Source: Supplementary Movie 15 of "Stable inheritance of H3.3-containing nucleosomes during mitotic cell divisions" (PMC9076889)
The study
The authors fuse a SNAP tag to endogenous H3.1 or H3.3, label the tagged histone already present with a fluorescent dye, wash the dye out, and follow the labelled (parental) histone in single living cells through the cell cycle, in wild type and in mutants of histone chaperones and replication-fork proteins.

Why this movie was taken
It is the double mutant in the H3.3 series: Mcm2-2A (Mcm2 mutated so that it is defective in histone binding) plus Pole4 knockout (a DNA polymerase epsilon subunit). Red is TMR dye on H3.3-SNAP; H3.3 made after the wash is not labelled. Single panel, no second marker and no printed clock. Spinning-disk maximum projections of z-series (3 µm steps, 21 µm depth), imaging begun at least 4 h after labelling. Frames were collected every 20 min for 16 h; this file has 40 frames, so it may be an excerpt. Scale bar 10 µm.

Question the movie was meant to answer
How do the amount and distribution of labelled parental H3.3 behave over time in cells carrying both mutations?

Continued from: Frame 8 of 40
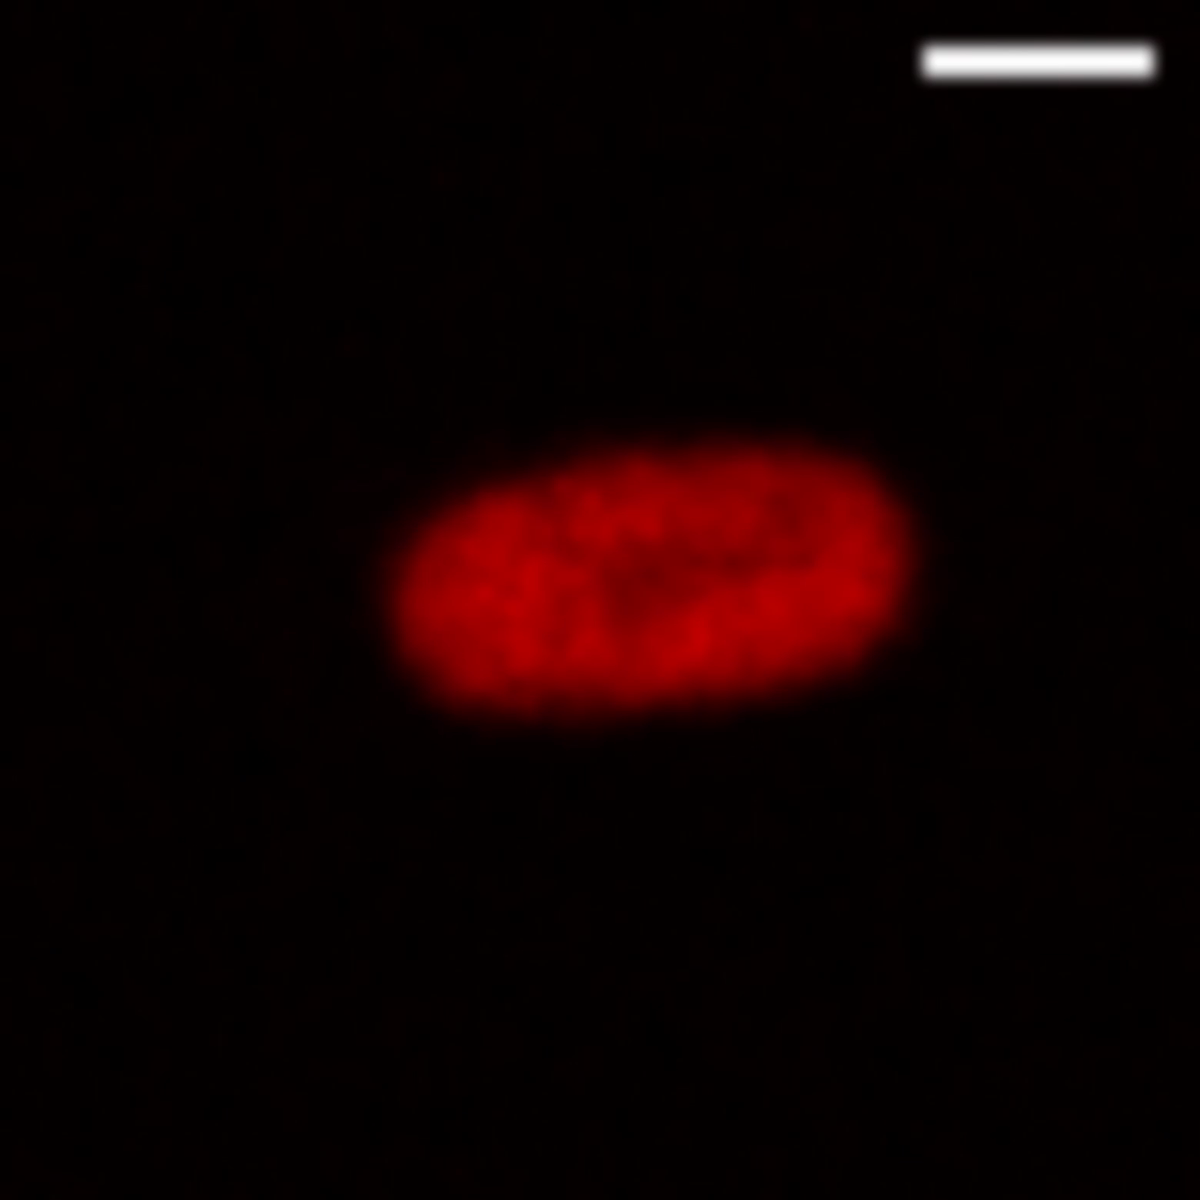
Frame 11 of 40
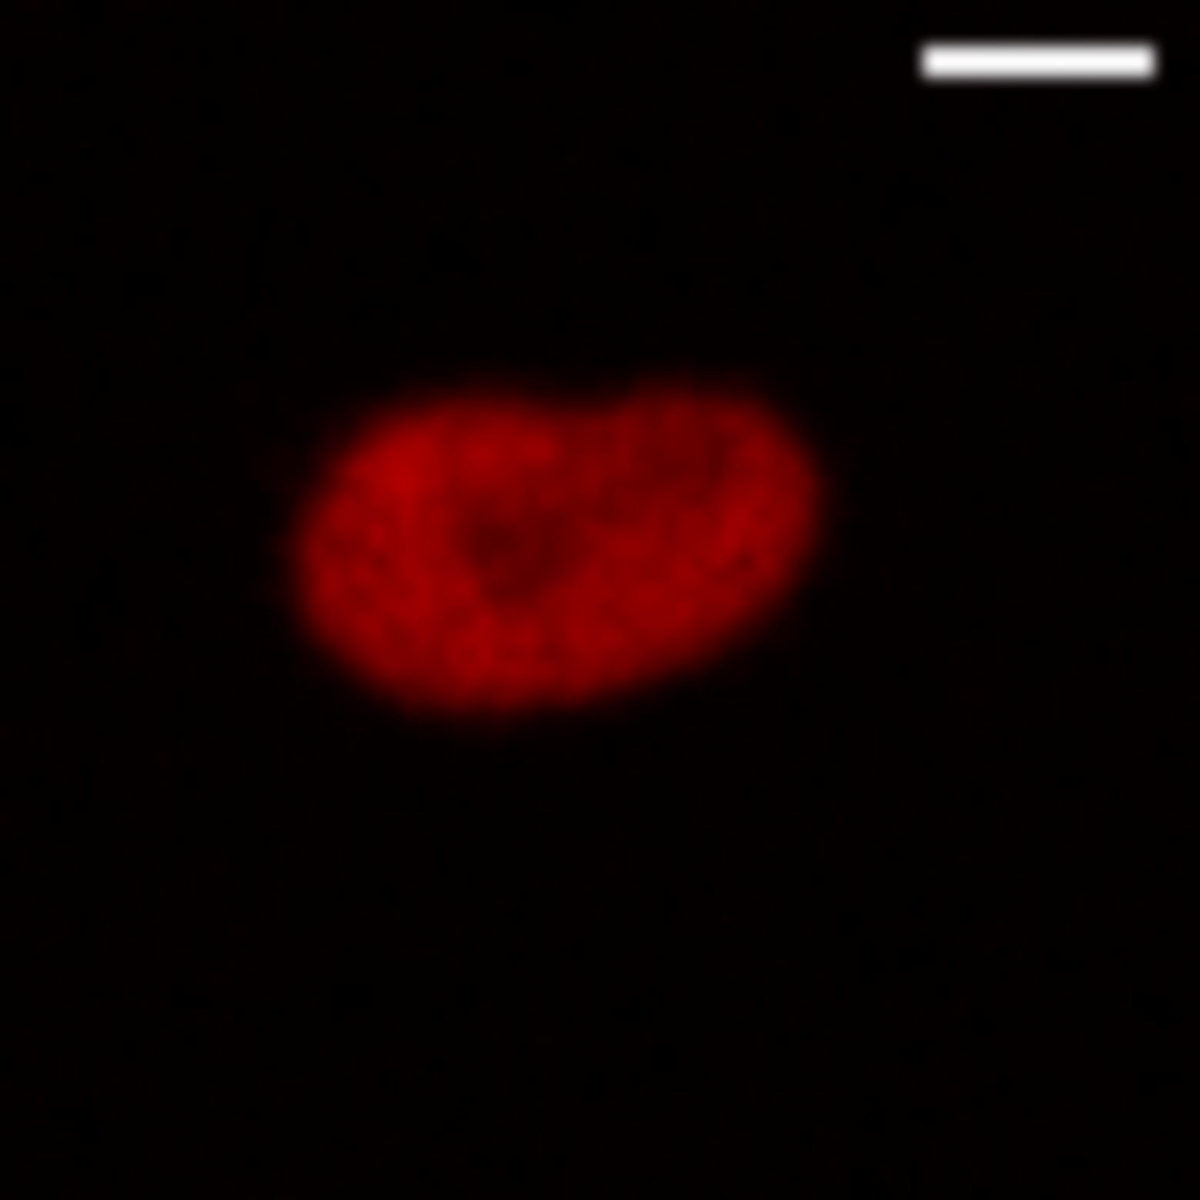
The soft nucleus is being bent again while the cell stays in interphase. It first tilts and shifts about 3 µm one way, then reverses and travels roughly 7 µm over the next two intervals, curving into a bean and then broadening to about 13–14 µm with a cleft on one side. This back-and-forth motion argues against the steady migration I suggested last time. Changing pushes from the cytoskeleton or an unlabelled neighbour fit better. Chromatin remains continuous and decondensed beneath the cleft, so this is not division.

One weakly labelled patch near the centre is now compact and distinct, probably a nucleolus brought into clearer view as the nucleus turned or flattened.

Parental H3.3 holds its brightness while the nucleus tilts, then dims by about 13% over the two intervals of bending and broadening, as the projected area rises by about 19%. Label density falls no faster than the chromatin spreads, so thinner chromatin explains it better than eviction. Bleaching or slow loss would have to be too small to show.

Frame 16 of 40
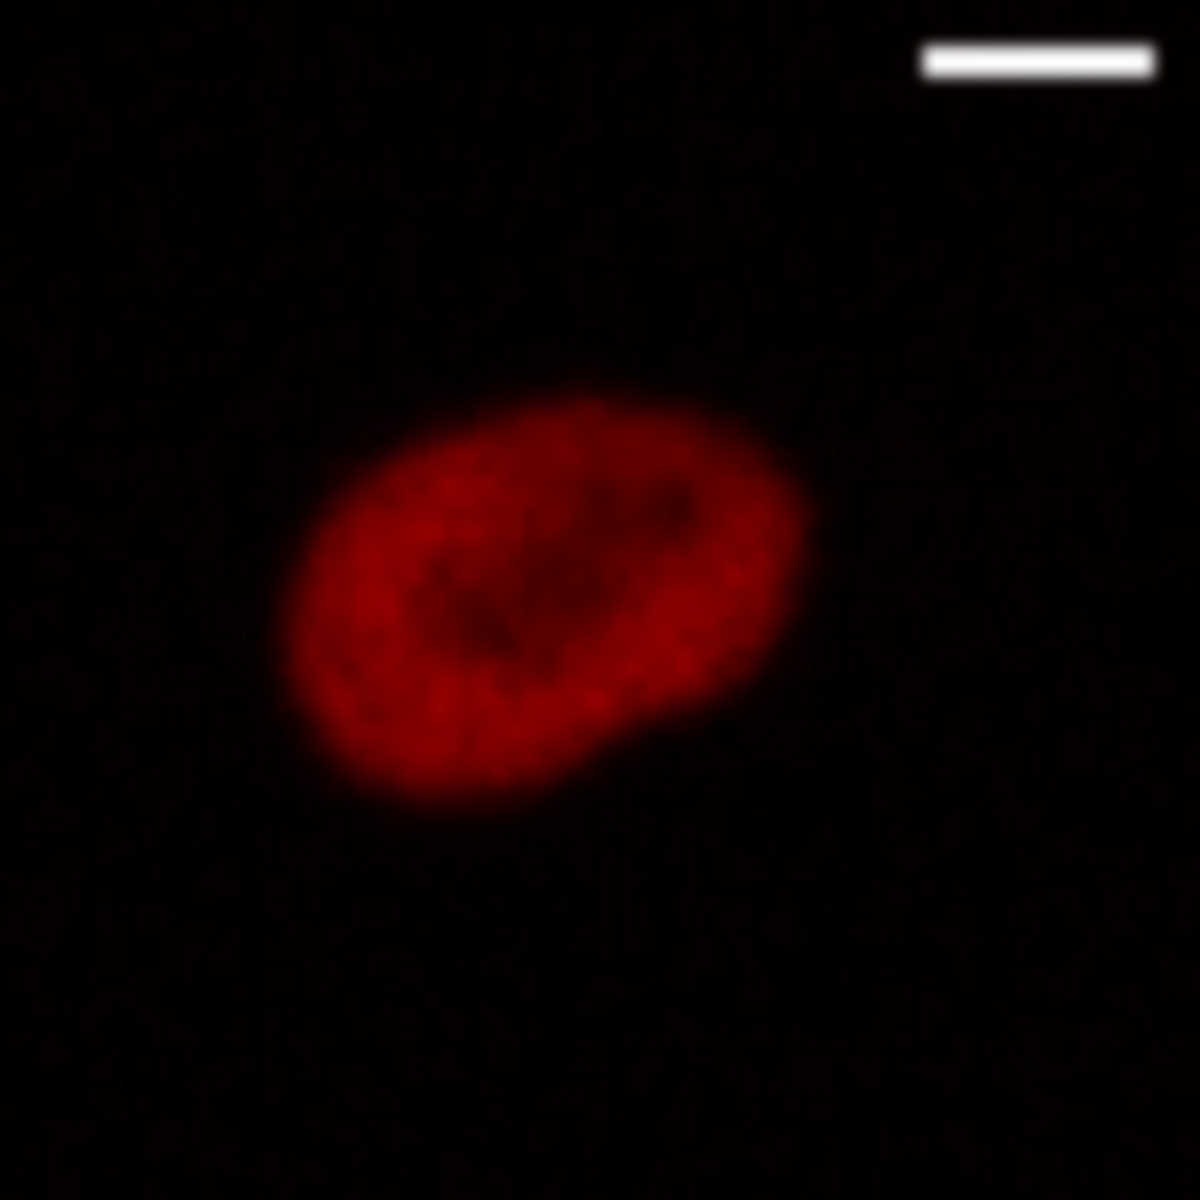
The cell remains in interphase while its nucleus stays bent, then unfolds. The cleft deepens to about 1.5 µm and persists for about an hour, with the nucleus longest midway and the cleft deepest just before release. It then opens within a single interval, leaving a broader oval of about 23 by 15–16 µm with a slight new dip on the opposite side. This cleft outlasted the first, so whatever pressed here, perhaps an unlabelled neighbour or the centrosomal cytoskeleton, was sustained before it let go.

As the nucleus opens, the weakly labelled centre becomes one long zone about 12 µm across, probably nucleoli aligned in a flatter nucleus.

Parental H3.3 keeps its brightness while bent, then dims by about 14% over the last two intervals as the projected area grows by nearly a quarter. Flattening would do this without histone loss. The outline is now about 1.8 times its starting area, so nuclear growth through S or G2 could also dilute old H3.3. Brightness times area is no lower than at the start, so no sizeable loss or bleaching is evident, and no chromosomes condense.

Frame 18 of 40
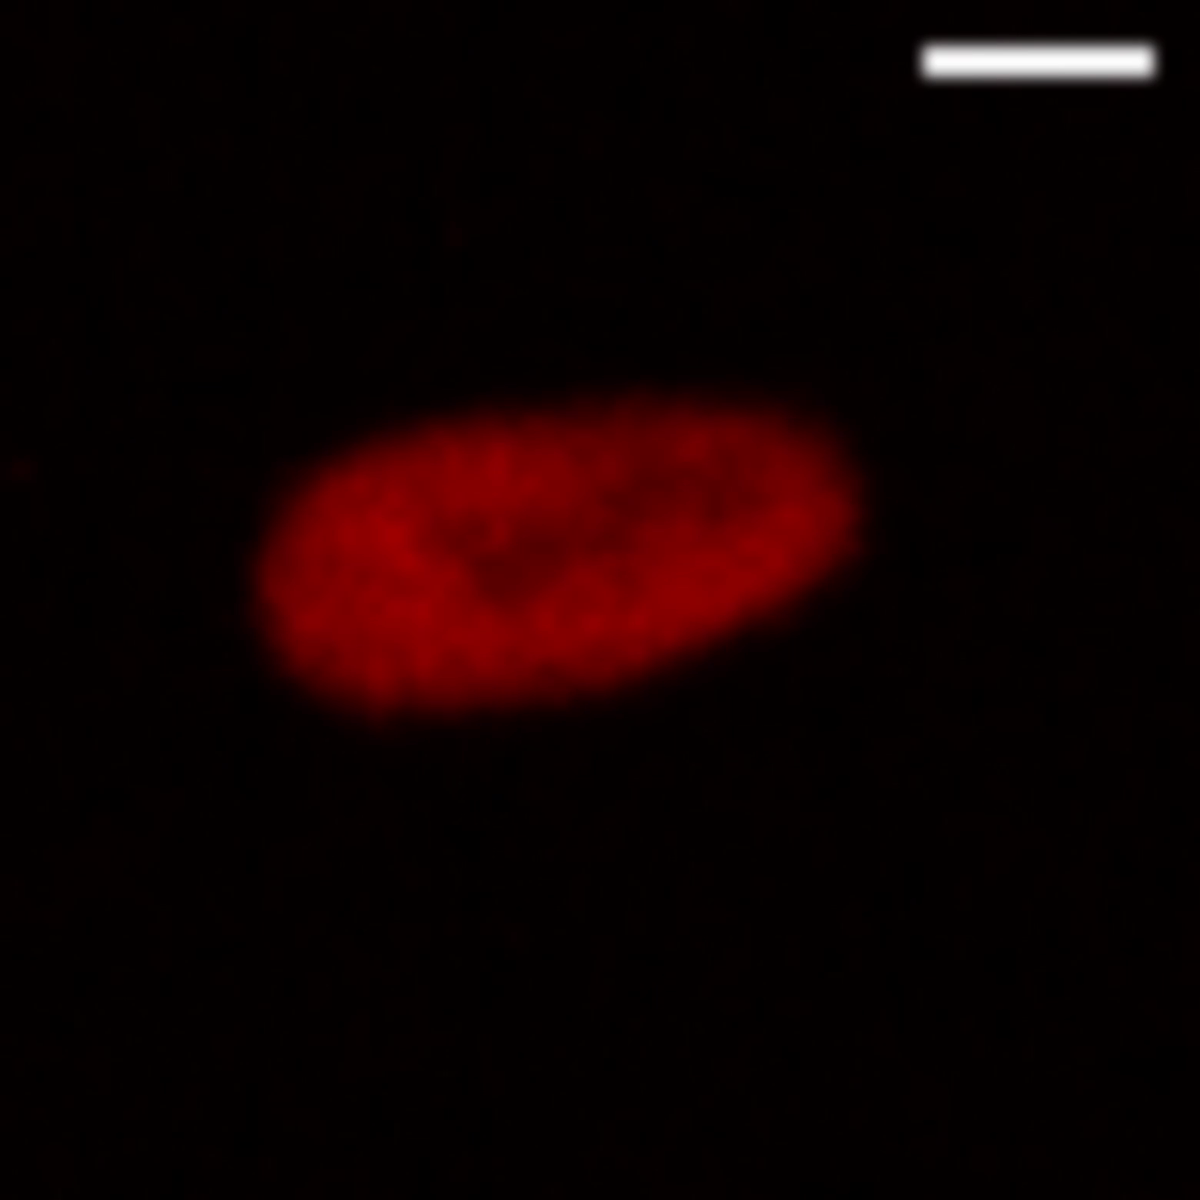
The interphase nucleus first smooths itself, then is drawn out. Over the first interval its slight dip all but disappears while it stays a broad oval. In the second it lengthens from about 23 to about 26 µm and narrows from nearly 16 to about 12 µm, with its centre moving only about 2 µm. Stretching with so little travel suggests lateral squeezing or tension along the long axis, from the cell's cytoskeleton or an unlabelled neighbour; tilting of a flattened nucleus could also narrow its outline.

The single weakly labelled zone contracts into a compact central patch and a fainter one toward one end, consistent with nucleoli hidden differently as chromatin is rearranged around them.

Parental H3.3 brightens by about 8% as the nucleus narrows and its projected area falls by about 12%. Label that cannot be replenished therefore became denser when the nucleus was squeezed, which supports nuclear shape as part of the earlier dimming. It cannot exclude slow replication-linked loss. Chromatin remains decondensed, so the elongation is not evidence of mitosis.

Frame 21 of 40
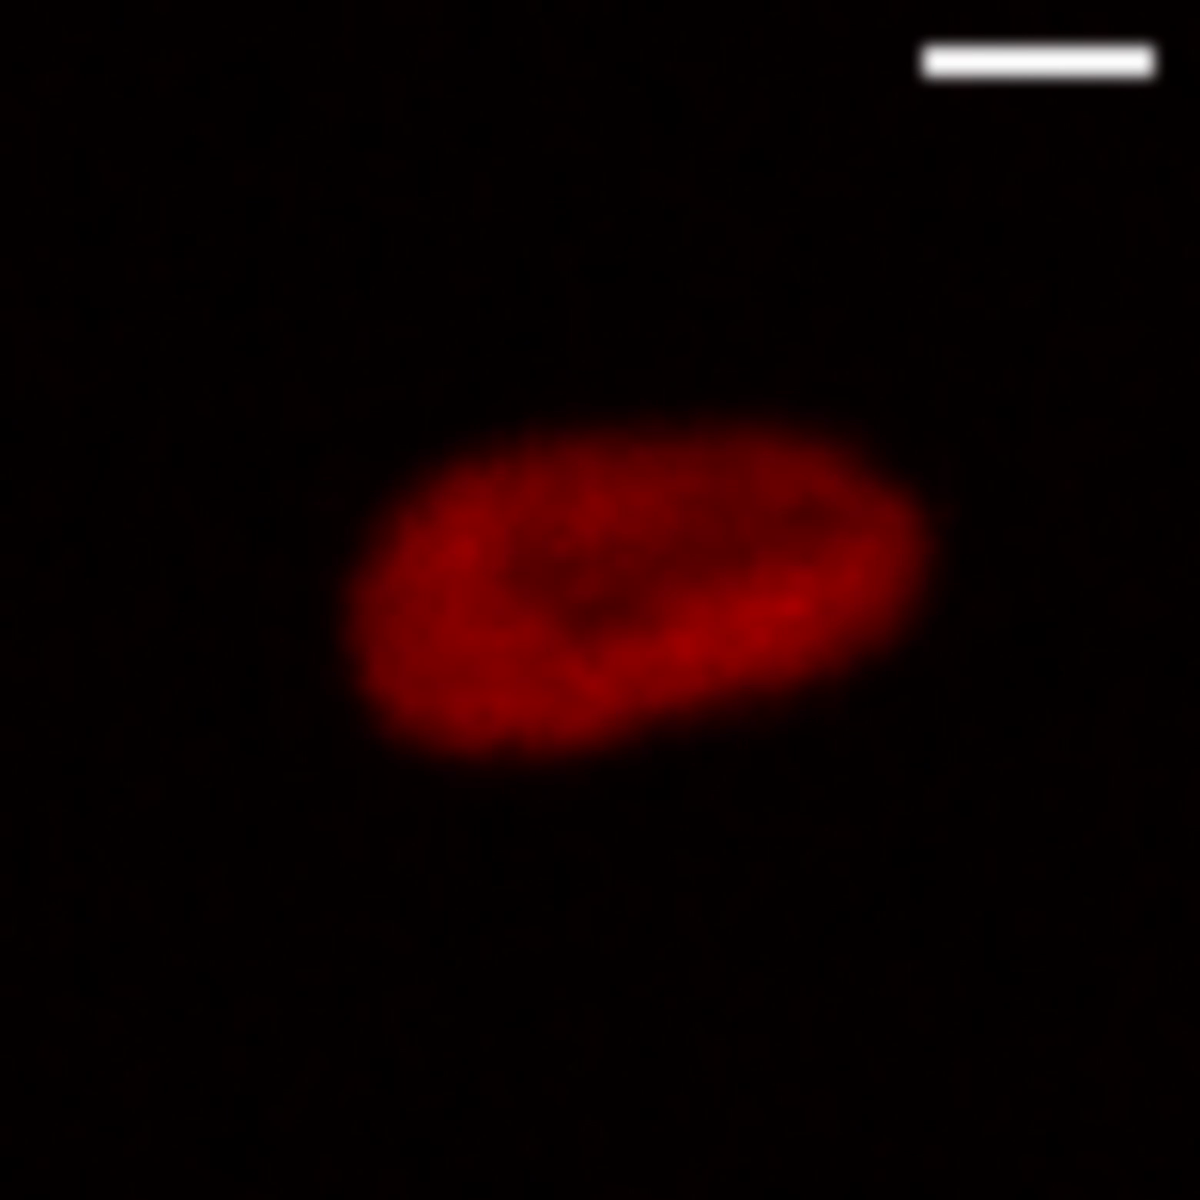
The interphase nucleus relaxes and is squeezed again, so the stretch noted last time was temporary. It first stays long and fairly narrow, then shortens to about 24 µm and widens to nearly 15 µm. In the last interval it narrows to about 13 µm, with a shallow dip along one flank. Its centre wanders back and forth by 2–3 µm per interval, so the cytoskeleton or an unlabelled neighbour is probably still pressing on a soft nucleus.

Parental H3.3 dims when the nucleus is broadest. When it narrows, label brightens mainly in the chromatin along the dipped flank, while the opposite side stays dimmer. Local compaction there, or a tilt bringing denser chromatin into the projection, explains this better than histone moving between regions. The weakly labelled patches merge into one broad zone, probably nucleoli and looser chromatin seen at a new angle.

The label on the dimmer side is slightly below its level an hour earlier, but that is within earlier shape-linked swings. Slow eviction, dilution or bleaching is therefore neither shown nor excluded.

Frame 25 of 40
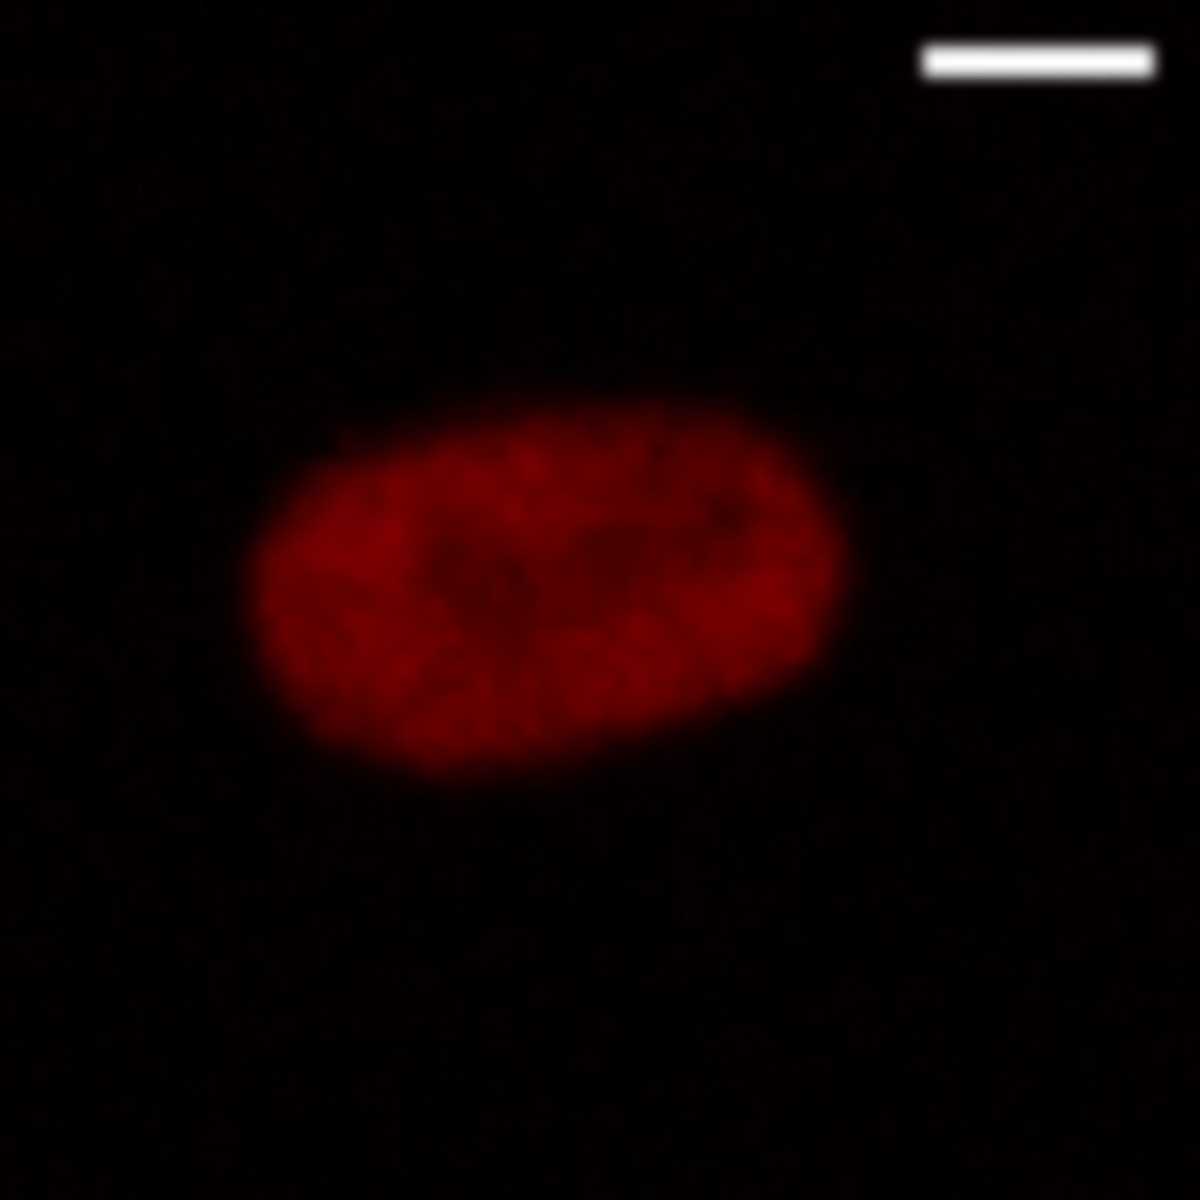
The interphase nucleus broadens again, and its repeated squeezing now sits on top of an overall increase in size. It stays narrow and reaches about 26 µm long before widening over the last two intervals to about 15 µm with little shortening, while drifting about 4 µm. Its projected area is now nearly twice that at the start, too sustained for a passing push alone. Growth through S or G2 is likely, though flattening could contribute.

Parental H3.3 evens out within one interval: the bright flank fades as the opposite side brightens, supporting tilt or local compaction over histone exchange. Label then dims gradually as the nucleus widens. If old H3.3 is retained while DNA and unlabelled histone accumulate, its density should fall in just this way; a maximum projection cannot show whether the total also fell, so slow eviction and bleaching remain possible.

The weakly labelled zone resolves into a large patch and smaller ones toward one end, probably separate nucleoli. Chromatin remains decondensed, with no mitotic entry.

